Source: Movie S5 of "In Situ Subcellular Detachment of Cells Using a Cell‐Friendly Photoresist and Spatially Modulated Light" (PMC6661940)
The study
The authors grow cultured cells on thin films of PDMP, a light-sensitive polymer that becomes soluble in culture medium after illumination at about 365 nm. The film is plasma-treated and coated with fibronectin so that cells can adhere. A digital micromirror device on the microscope shapes the light (spatially modulated light), so that chosen areas of film, from whole cell groups to parts of one cell, can be illuminated while the cells are filmed.

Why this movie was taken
It is the test on a small multicellular cluster. The cells are MDCK (dog kidney epithelial cells), which form tight cell-cell junctions. Light was applied to the entire area at time 0 for 3 s. Single panel, transmitted-light DIC in grey; no fluorescent marker. The printed clock (min:sec) runs from 00:00 to 01:00 over 61 frames, so about 1 s per frame. Scale bar 50 µm.

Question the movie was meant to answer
What happens to the shape, position and cell-cell contacts of a small epithelial cluster after the film under all of it is illuminated, and over what time?

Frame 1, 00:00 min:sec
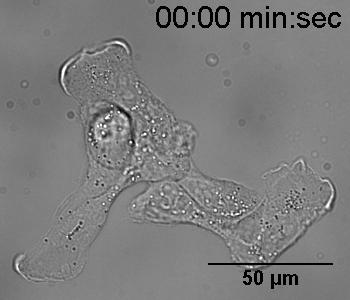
A small island of MDCK cells, probably six or so, is spread and anchored, and is probably pulling its substrate inward while its members hold on to one another. In such epithelia, integrins grip fibronectin, here coated on the PDMP film, and the actomyosin cytoskeleton contracts against those grips; E-cadherin junctions, tied to the same actin, carry the tension from cell to cell. Spread shape is therefore a force balance. Dissolving the film should remove the anchorage without directly cutting junctions or motors, testing whether the contractile load shortens the cells and whether their contacts hold.

At time 0 the cluster is still well anchored. It stretches roughly 130 µm across in thin, flat arms, and the outermost cells end in broad lamellipodia with thick, ruffled rims, facing away from the group as expected of migrating edge cells. Smooth, concave free edges between the arms suggest contractile actin bundles under tension between adhesions, though DIC cannot show force or actin directly. Fine boundary lines mark contacts between neighbours in the arm with several cells, and a narrow bridge joins that arm to the main body. One tall, rounded cell sits amid the flat ones; it may be preparing to divide or be weakly attached. No response to light is visible yet.

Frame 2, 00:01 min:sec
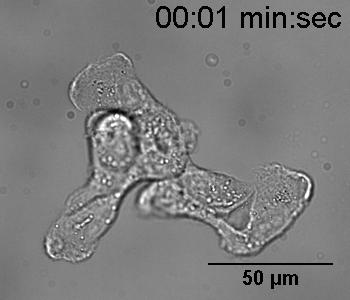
The cluster has lost part of its anchorage and is recoiling under tension it already carried. All three arms shorten toward the group: the long single-cell arm by roughly 13 µm, the others by about 6-9 µm, and the greatest length falls from about 130 to 110 µm. The clock gives this step one second, though how the 3 s exposure falls on the clock is not shown. Even if the step lasted a few seconds, it is fast for lamellipodial remodelling or new signalling and fits elastic release of pre-stressed actomyosin once fibronectin's support dissolves. In this study's control, a HeLa cell on PMMA kept its spread shape after a longer exposure, which argues against an effect of light alone. Integrins probably still hold fibronectin that has come free with the film, though DIC cannot show this.

Release is uneven. The long arm's broad lamellipodium has collapsed into a blunt tip, while the terminal cell of the multicellular arm keeps its outer rim. That cell's flat inner margin has pulled away from its neighbour along part of their border, opening what looks like a triangular gap but staying joined at both ends, so the recoil apparently exceeded what this contact could hold; a very thin sheet could still span the space. The main-body contacts persist. Darker, thicker edges suggest the cells are growing taller as they shorten.

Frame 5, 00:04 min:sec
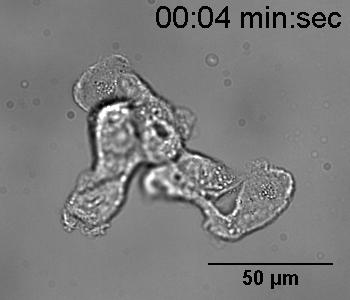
The cluster keeps drawing itself together, but at a lower rate: its greatest length falls from about 110 to 97 µm in three seconds, roughly 4 µm/s against about 20 µm in the first clock second. This slowing fits a viscoelastic release, with stored tension spent first and then cytoplasmic drag, residual adhesion and perhaps motor-driven shortening setting the pace. Recoil of the split arm fades each second, while the single-cell arm withdraws steadily and its tip crumples into small folds, probably membrane left over as the cell area shrinks.

The third arm's cell barely moves and stays thin, its granules almost in place, so it probably still grips the substrate. The lower body and the other two arms move toward it, making it the likely anchor. Bulkier, more strongly contrasted cells in the body and at the split arm's inner end suggest that they are gaining height. The triangular gap persists without tearing further, and the other contacts transmit the pull intact.

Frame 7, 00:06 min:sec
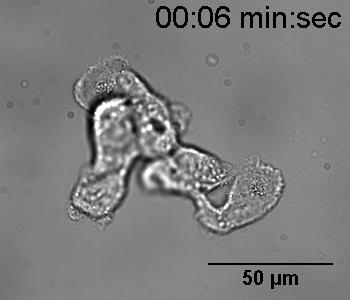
The cluster continues to pull together, and much of the motion is now whole cells being towed by their neighbours. Its greatest length falls from about 97 to 93 µm in two seconds, roughly 2 µm/s, continuing the slowdown. The split arm's terminal cell moves inward at a near-steady 2 µm/s, and the triangular gap travels with it at almost the same size. Its remaining attachments at both ends of the gap therefore carry the pull without further tearing, and the cell has probably lost most of its grip on the substrate.

Its smooth outer rim becomes beaded and rough, as the single-cell arm's did earlier, probably because the unsupported lamellipodium is folding up. The single-cell arm withdraws about 4 µm, leaving wispy membrane folds at its tip.

The third arm's cell still holds its outer edge and granules nearly in place while the neighbouring body slides about 2 µm toward it, which supports its role as anchor. Its outer margin is roughening, so that hold may be weakening.

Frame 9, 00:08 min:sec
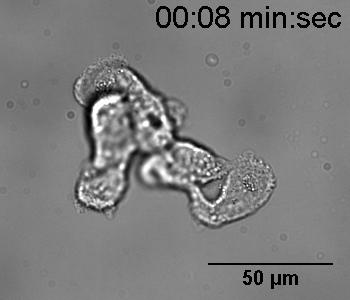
The cluster is still closing up on its last anchored cell, and the rest of it is being hauled in through intact contacts. The split arm's terminal cell moves inward about 4 µm in two seconds, keeping the earlier 2 µm/s, while its own spread shape shrinks only slightly, so it is mostly towed. It now gains on its neighbour, and the triangular gap becomes smaller. This probably reflects the arm shortening and bringing the torn borders together; nothing here shows that the cells have made a new junction.

The single-cell arm withdraws about 3 µm and becomes more compact. Some of its wispy membrane is gone from the tip, perhaps folded or drawn back into the cell.

The third arm's outer edge still holds. The body advances about 2 µm toward it, narrowing the flat strip between them and partly obscuring the round structure at its inner end. That cell is therefore being crowded or partly covered from its inner side rather than retracting from its rim, consistent with residual outer adhesion.

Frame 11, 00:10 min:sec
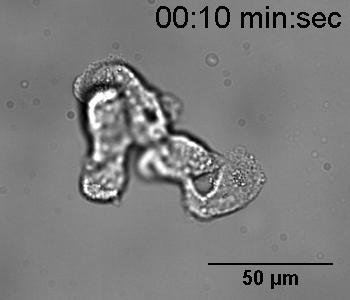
The cluster is still being pulled in through its remaining contacts, and its last anchored cell is now starting to thicken at one edge. The split arm's terminal cell moves inward another 4 µm or so in two seconds. Its granules travel with it and its spread area hardly changes, so towing at about 2 µm/s still dominates over its own shortening. The gap behind it becomes rounder and its borders hold at both ends; a few sharp granules now lie inside it, so it may be partly covered by a thin flap of cell.

The single-cell arm shortens by almost 3 µm and narrows. Its ragged fringe gives way to a compact, strongly contrasted rim with one small tag left, probably because the loose membrane is folding into a rounding, taller cell.

The body advances about 2 µm over the third arm's cell, encroaching on its granules, which themselves begin to shift by about 1 µm the same way, away from the group. That cell's outermost rim stays nearly in place, but the thick, high-contrast edge now extends farther around its side nearest the body. Its inner part is probably rising or losing adhesion and being pushed outward, while the far rim still grips.

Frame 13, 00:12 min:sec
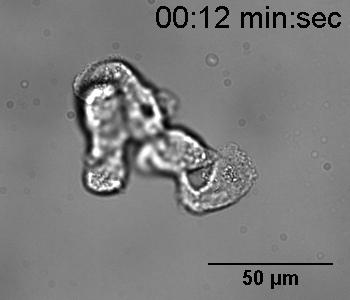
The cluster is still shortening toward its last anchored cell, and that cell's grip now appears to be peeling back along its outer margin. The thick, high-contrast edge continues from its body-facing side over more of the far rim, and part of the granular fringe there has thinned or drawn in by about 1 µm. The most distant side remains fixed, so adhesion has probably shrunk to a smaller patch. The body moves roughly 2 µm farther over it.

The split arm's terminal cell is towed in by about 3-4 µm. Its granules move nearly as far and its outline shrinks only slightly; the gap travels with it without tearing further, so the contacts at its ends are still bearing the load.

The single-cell arm shortens about 3 µm, and its last small tag is almost gone, leaving a smooth, rounded end. With no sign of remaining grip at that tip, residual cortical tension is probably rounding the cell up.

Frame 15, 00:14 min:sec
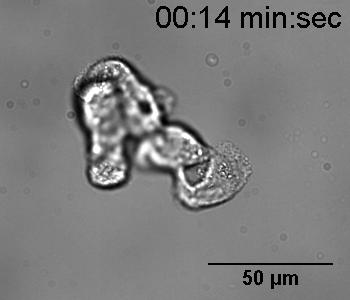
The cluster is still being drawn toward its one gripping cell, while that cell's hold shrinks further. The thick, high-contrast edge has spread along more of its outer margin, leaving a thin granular fringe mainly on the side facing away from the split arm. That patch hardly moves as the body rides another 1-1.5 µm over the cell, so the remaining adhesion is probably confined there and peeling from its ends.

The split arm's terminal cell follows more slowly. Its granules and its outer rim both move about 2-2.5 µm, against almost 4 µm in the two seconds before, so the cell is being towed with little shortening of its own while the pull itself weakens. The gap keeps its size, and both flanking attachments still carry the pull.

The single-cell arm shortens by about 2 µm, and its blunt tip also swings about 1 µm toward the split arm. A free end could turn like this under uneven cortical tension or as the body it hangs from rotates; the frames do not separate these.

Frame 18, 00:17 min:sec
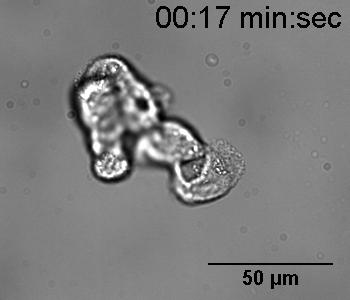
The cluster's shortening is slowing, consistent with most of the recoverable tension being spent: its span falls only about 3 µm in three seconds, to roughly 77 µm. The split arm's terminal cell now shifts about 2 µm, well under its earlier 2 µm/s. Its outer rim comes in nearly 3 µm, somewhat more than its granules, so a little of its own shortening now adds to the towing. The gap keeps its shape and both flanking attachments hold.

The single-cell arm is still active. Its end draws in about 3 µm and narrows from a blunt column into a ball on a slight neck, its granules crowded inside. Cortical tension is probably rounding this unanchored end, while the neck keeps it joined to the body.

The body advances only about 1 µm over the third arm's cell. The thick edge there bulges outward by a similar amount, and the granular fringe thins further but barely moves, suggesting that a small adhesive patch remains beneath a cell being crowded upward.

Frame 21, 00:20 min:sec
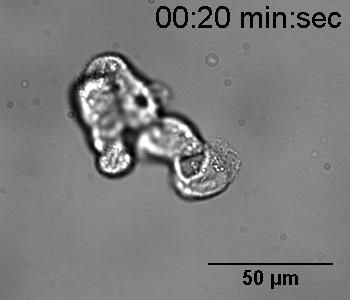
The cluster is nearing a compact shape, with most of its pull apparently spent: its span falls only 1-2 µm in three seconds, to about 75 µm. The split arm's terminal cell is still towed in, its granules and outer rim moving together by about 1.5-2 µm. Its gap keeps its size and both ends hold. Granular material shows more clearly inside the gap, so it may not be empty; it could be a thin sheet of cell edge or material left on the substrate.

The rounded end of the single-cell arm moves about 3 µm, partly inward and partly toward the split arm, kinking at its neck. The main body slides only about 1 µm without obvious rotation, so the turn is mostly local, probably from uneven cortical tension at the neck.

The third arm's thick edge bulges outward another 1 µm and has replaced most of the granular fringe, leaving a thin trace. Its remaining adhesive patch is probably nearly lost or hidden beneath the rising cell.

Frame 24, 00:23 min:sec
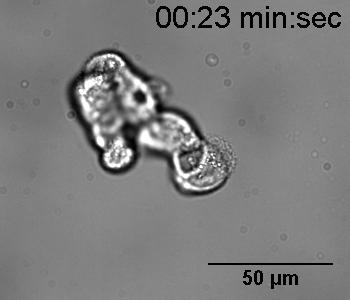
The cluster is still closing slowly, mainly as a linked unit moving toward the third arm's cell. Its span falls another 1-2 µm in three seconds, to roughly 74 µm. The body shifts about 1.5 µm, and the third arm's cell slides the same way: its granules and its outer margin move about 1 µm outward, away from the group. A firm anchor under tension would stay put or be drawn inward, so this cell is now slipping rather than holding, probably pushed as the body crowds it, with at most a weak grip beneath. DIC cannot show the adhesion itself.

The split arm's neighbouring and terminal cells follow by about 2-2.5 µm with little change in shape, so their contacts still transmit the pull. The gap neither widens nor seals. The granular material inside it travels with the gap, which argues against residue fixed to the substrate; a thin flap of cell or released matrix attached to it is more likely.

The single-cell arm's ball draws in about 2 µm, again leaning toward the split arm. Its neck shortens but remains continuous with the body.

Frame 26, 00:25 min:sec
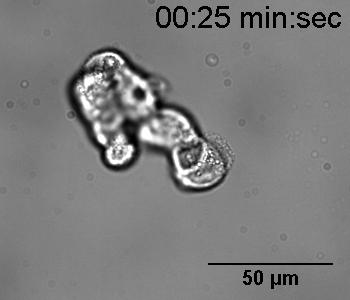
The cluster keeps shortening by about 1 µm, to roughly 73 µm, and the clearest new change is in the split arm's terminal cell, which is now also rounding up. Its thick, high-contrast edge extends farther around its outer side, while the granular fringe beyond it narrows and draws in by nearly 1 µm. Its thin margin is probably being folded or pulled into a taller cell by residual cortical tension, as happened earlier at the single-cell arm, with little grip left to oppose it.

The body, the neighbouring cell and the gap shift together by about 1-1.5 µm toward the third arm's cell, so the contacts still transmit the pull. The gap becomes squarer, its border with the terminal cell straightening, but it neither seals nor tears.

The third arm's cell keeps slipping outward, its granules and margin by about 0.6-0.8 µm, roughly half to two-thirds of the body's shift, so it drags without holding firm. The single-cell arm's ball draws in about 1.5 µm on a shorter neck, again leaning toward the split arm.

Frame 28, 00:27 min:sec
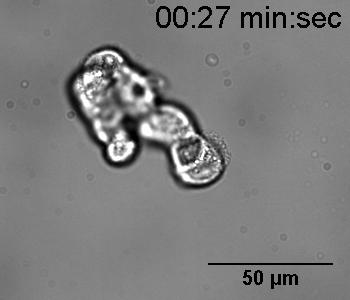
The cluster is now mostly drifting together as a linked unit toward the third arm's cell, with little further change of shape. Its body, the split arm's neighbouring cell, the gap and the terminal cell all shift by about 1.5 µm in two seconds, while the span shortens by only about 1 µm, to roughly 72 µm. Such matched movement means the contacts on both sides of the gap still carry the slow pull, and the torn border neither reseals nor extends.

The terminal cell's granular fringe travels inward with it, so this margin probably has little substrate grip left. The thick edge beside the fringe gains a little contrast, consistent with continued rounding.

The third arm's granules and outer edge slide outward by about 0.7-0.8 µm, about half the body's shift, as the body crowds the cell. The single-cell arm's ball draws in almost 2 µm, still leaning toward the split arm, and its neck shortens; residual cortical tension probably drives this.

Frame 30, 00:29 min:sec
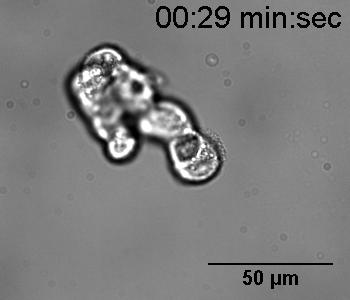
The cluster is still creeping as one linked unit toward the third arm's cell. The body moves a little over 1 µm in two seconds, while the neighbouring cell, gap and terminal cell of the split arm come in by about 1.5-2 µm. The span therefore shortens by no more than about 1 µm, to roughly 71 µm. The gap keeps its squarish outline and travels with both borders, so the contacts at its ends still carry the pull without tearing or resealing.

The terminal cell's granular fringe is drawn in by nearly 2 µm and narrows slightly, consistent with loose margin being gathered into a rounding cell with little grip left. The single-cell arm's ball comes in by about 1 µm and sits closer against the body, now moving little faster than the rest.

The third arm's granules and outer edge slide outward by another 0.7-0.8 µm, the same slow pace as in the preceding seconds, with no sudden release. Crowding by the overlapping body would push a loosely held cell this way.

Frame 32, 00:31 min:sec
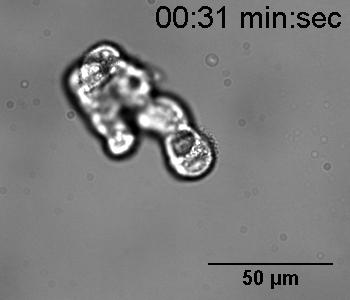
The cluster makes a brief surge, the fastest shared movement for many seconds, and it is largest at the split arm's end. Between 00:29 and 00:30 the terminal cell and the gap move about 1.6 µm in one second, twice their previous rate, and their path turns more toward the body; the neighbouring cell follows by about 1.2 µm, the body by about 1.1 µm and the third arm's cell by only about 0.65 µm. The terminal cell's outer granular fringe narrows at the same time. This gradient suggests that the fringe gave up some last hold and that the tension it had opposed was then released through the joined cells.

The third arm's cell slides outward, away from the group, by about 1-1.3 µm in the two seconds. An anchor that failed under tension would recoil toward the body instead, so this is more likely a loosely held cell pushed along with the island. A straight, dark border becomes clearer where the body meets it.

The span shortens by about 1 µm, to near 70 µm, and much of the motion is translation of the whole island. Its contacts stay intact, and the single-cell arm's ball moves about 1.5 µm with the body.

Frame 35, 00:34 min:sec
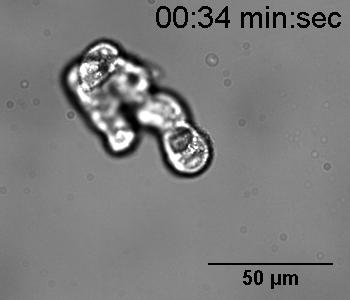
The cluster is still tightening, but its shared movement has dropped to about half the rate seen before the brief surge, as expected if that step spent much of the remaining tension. The third arm's granules and outer margin advance together by a little under 1 µm in three seconds, and the body by about 1-1.5 µm, so little of the island seems firmly held; the slow pace could also mean that a weak, dragging grip remains.

The split arm's terminal cell and gap come in by about 1.5-2 µm, slightly faster than the body, so the span shortens by only about 1 µm, to roughly 69 µm. The gap keeps both borders, and its flanking contacts neither tear further nor visibly reseal.

The terminal cell's granular fringe narrows again as its smooth, thick edge takes over, probably as cortical tension folds the last loose margin into a rounder cell. The single-cell arm's ball moves by about 1 µm, much like the body, suggesting that its own retraction is nearly finished.

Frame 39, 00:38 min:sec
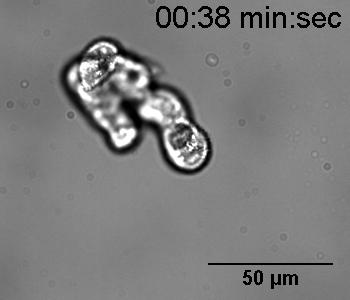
The cluster is close to a settled shape, and the little motion left is still a slow shared creep toward the third arm's cell. Over four seconds the body moves about 1 µm and the split arm's cells and gap about 1.5-2 µm, so the span shortens by only about 1 µm, to roughly 68 µm. That is about a quarter of a micrometre per second, against more than 20 in the first second, consistent with nearly exhausted tension working against drag and weak residual grip.

The third arm's granules and outer margin shift only about 0.5 µm, less than the body, so that cell is probably dragging on a weak hold rather than fully free.

The gap keeps both borders, and more granular texture shows inside it; a thin flap of cell folding into it is possible, but resealing is not shown. The single-cell arm's ball moves about 1.5 µm, again leaning toward the split arm, so its retraction was not quite finished.

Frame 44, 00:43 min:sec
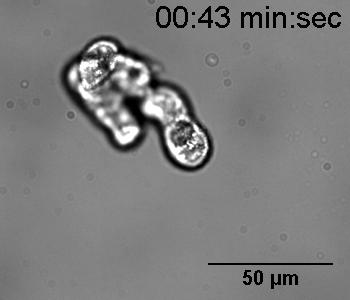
The cluster has almost stopped shortening, and what remains is mainly a slow adjustment of linked cells around its weakly held end. Over five seconds its span changes by less than 1 µm, staying near 67-68 µm, which fits nearly spent contractile tension balanced by drag, residual grip and the cells' own resistance to compression.

The third arm's granules hardly move, while the body shifts by about 0.5-1 µm, so that cell probably still drags on a small hold. The single-cell arm's rounded end moves about 1.5 µm, mostly sideways toward the split arm, whose neighbouring cell shifts a similar distance the same way; the terminal cell moves less, by about 1 µm. This looks more like gentle bending of the joined island than further retraction.

The gap and its flanking contacts persist. The terminal cell and the third arm's patch stay sharply focused while the body is blurred, suggesting that much of the cluster has risen off the focal plane.

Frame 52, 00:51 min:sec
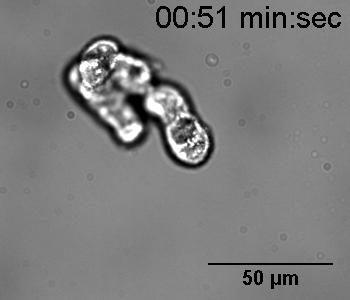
The cluster has essentially stopped shortening: its span changes by less than 1 µm in eight seconds. Stored tension is probably close to balanced by residual grip and the cells' resistance to further compression. The remaining motion is a slow bend of the joined island. The single-cell arm's rounded end moves about 1.5 µm, mainly toward the split arm, while the split arm's cells shift only about 1 µm and the main body less. The gap persists with its flanking contacts intact, so there is no visible sign of resealing or new tearing.

The third arm's cell is now almost stationary. Its sharply focused granular patch keeps its place and its outer border to within about 0.2 µm, and its outer margin hardly moves, while the band between patch and margin only darkens a little. The slow slide has therefore ended here, and this end is probably resting on or weakly held to the substrate while the rest of the island bends about it; slight further rounding could explain the darker band. The terminal cell's outer side becomes slightly rougher, perhaps from the last folding of its loose margin.

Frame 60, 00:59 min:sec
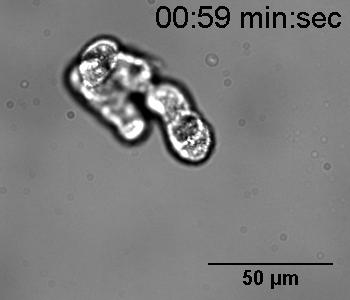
The cluster has reached a near-steady, compact state: its span stays near 66-67 µm over eight seconds, about half the starting length, so stored tension seems almost spent. The remaining motion is mostly a slow swing. The single-cell arm's end moves about 1.5 µm and the split arm's cells about 1 µm in the same sideways direction, while the third arm's cell hardly moves. The joined island therefore seems to pivot on that cell's weak residual hold as well as bend. That cell's granular patch stays in place, as it has since the slow slide ended.

The contacts linking the cells survive, with no further separation visible. The gap becomes rounder behind a thicker rim, and its interior is dark and granular, unlike the bare substrate. It may now be covered by a thin fold or cell edge, so calling it an open gap in the later notes is less secure; shadowing from the taller cells is possible too, and a renewed junction is not shown.

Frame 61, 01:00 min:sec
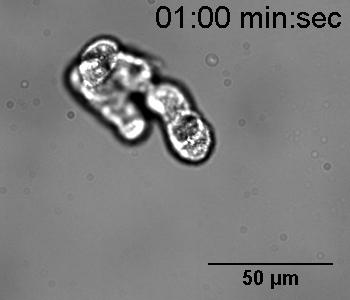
The cluster does not visibly change in this last second: its span stays near 66-67 µm, and its outline, granules and contacts match the previous frame. The remaining tension is therefore close to balanced by residual grip and the cells' resistance to compression. Any continuing creep is too slow to show over one second.

Over the minute, the span fell by about half. About a third of that loss came in the first clock second and roughly four-fifths by 17 seconds, which fits stored tension released elastically and then slowed by drag and uneven residual adhesion. The cells shortened, thickened and were towed together, mostly toward the third arm's cell, which held at first and then slid slowly outward with the island. One contact opened partway early on, but no cell separated from the island, so the junctions mostly outlasted the substrate grip.

The island ends lobed rather than spherical, without re-spreading. Remodelling into a smooth aggregate would probably take longer than this movie. Complete detachment is not shown.

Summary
The MDCK island's spread shape is a balance: actomyosin tension, passed between cells through junctions, pulls against integrin anchorage on fibronectin. Illumination should dissolve the film beneath that fibronectin and leave the tension unopposed. At 00:00 the island spans about 130 µm, with flat arms ending in lamellipodia. By 00:01 it has recoiled to about 110 µm, and one contact has opened partway. Shortening then slows, to about 93 µm at 00:06 and 77 µm at 00:17, consistent with elastic recoil followed by drag and possibly motor-driven contraction. Release is uneven. The single-cell arm rounds into a ball by about 00:17-00:23, while the split arm's terminal cell is towed by its neighbours. The third arm's cell is nearly still until about 00:08, probably as the last anchor; from about 00:09 it slides outward at roughly 0.3-0.5 µm/s as the body crowds it. A brief surge at 00:30-00:31, largest at the split arm's end, precedes a clear slowing. After about 00:43 the island mostly bends and swings, ending compact but lobed, at about 66-67 µm.

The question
The cluster shortens to about half its span, its cells round and apparently thicken, and its centre moves about 30 µm toward the third arm. About a third of the shortening occurs by 00:01 and about four-fifths by 00:17; it nearly stops after 00:43. Most contacts hold: one border opens partly at 00:01, but no cell leaves the island. The movie answers shape, position and order clearly (00:00, 00:01, 00:17, 01:00), though how the 3 s exposure falls on the clock is not shown, so the earliest rate is less certain. It answers contacts only partly, because DIC does not show junction proteins or whether the gap reseals. Complete detachment is not shown. The study's PMMA control, a HeLa cell that stays spread for 2.5 minutes after a 10 s exposure, supports film dissolution as the cause, but there is no matching MDCK control.

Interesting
First, one border opens in the first step, yet its ends carry the towing load. Perhaps that contact was young or cadherin-poor. The separation of its edges is clear; whether a thin sheet spans it, and the cause, are open. E-cadherin-GFP imaged before and after release would test both, and show whether the dark, granular interior seen late is a resealed junction or an overlapping fold.

Second, the third arm's cell holds while the others recoil, then slides away from the group. An anchor losing to tension should be drawn inward, so pushing by the rounding body, a grip hidden farther out, or slow medium flow may be involved. The motion is secure; its source is open. Paxillin-GFP with labelled fibronectin and film, plus free beads to report flow, could separate these.

Third, fast recoil gives way to slow shortening, suggesting stored tension followed by drag, with or without continuing myosin work. The slowing is secure, the mechanism moderately so. Inhibiting myosin shortly before illumination could help if the cells stay spread: altered prestress would change the first step, and lost motor work the later phase. The result may not be simple, because severed stress fibres with headless myosin IIA retract faster, probably through reduced internal friction [PMC4559901].

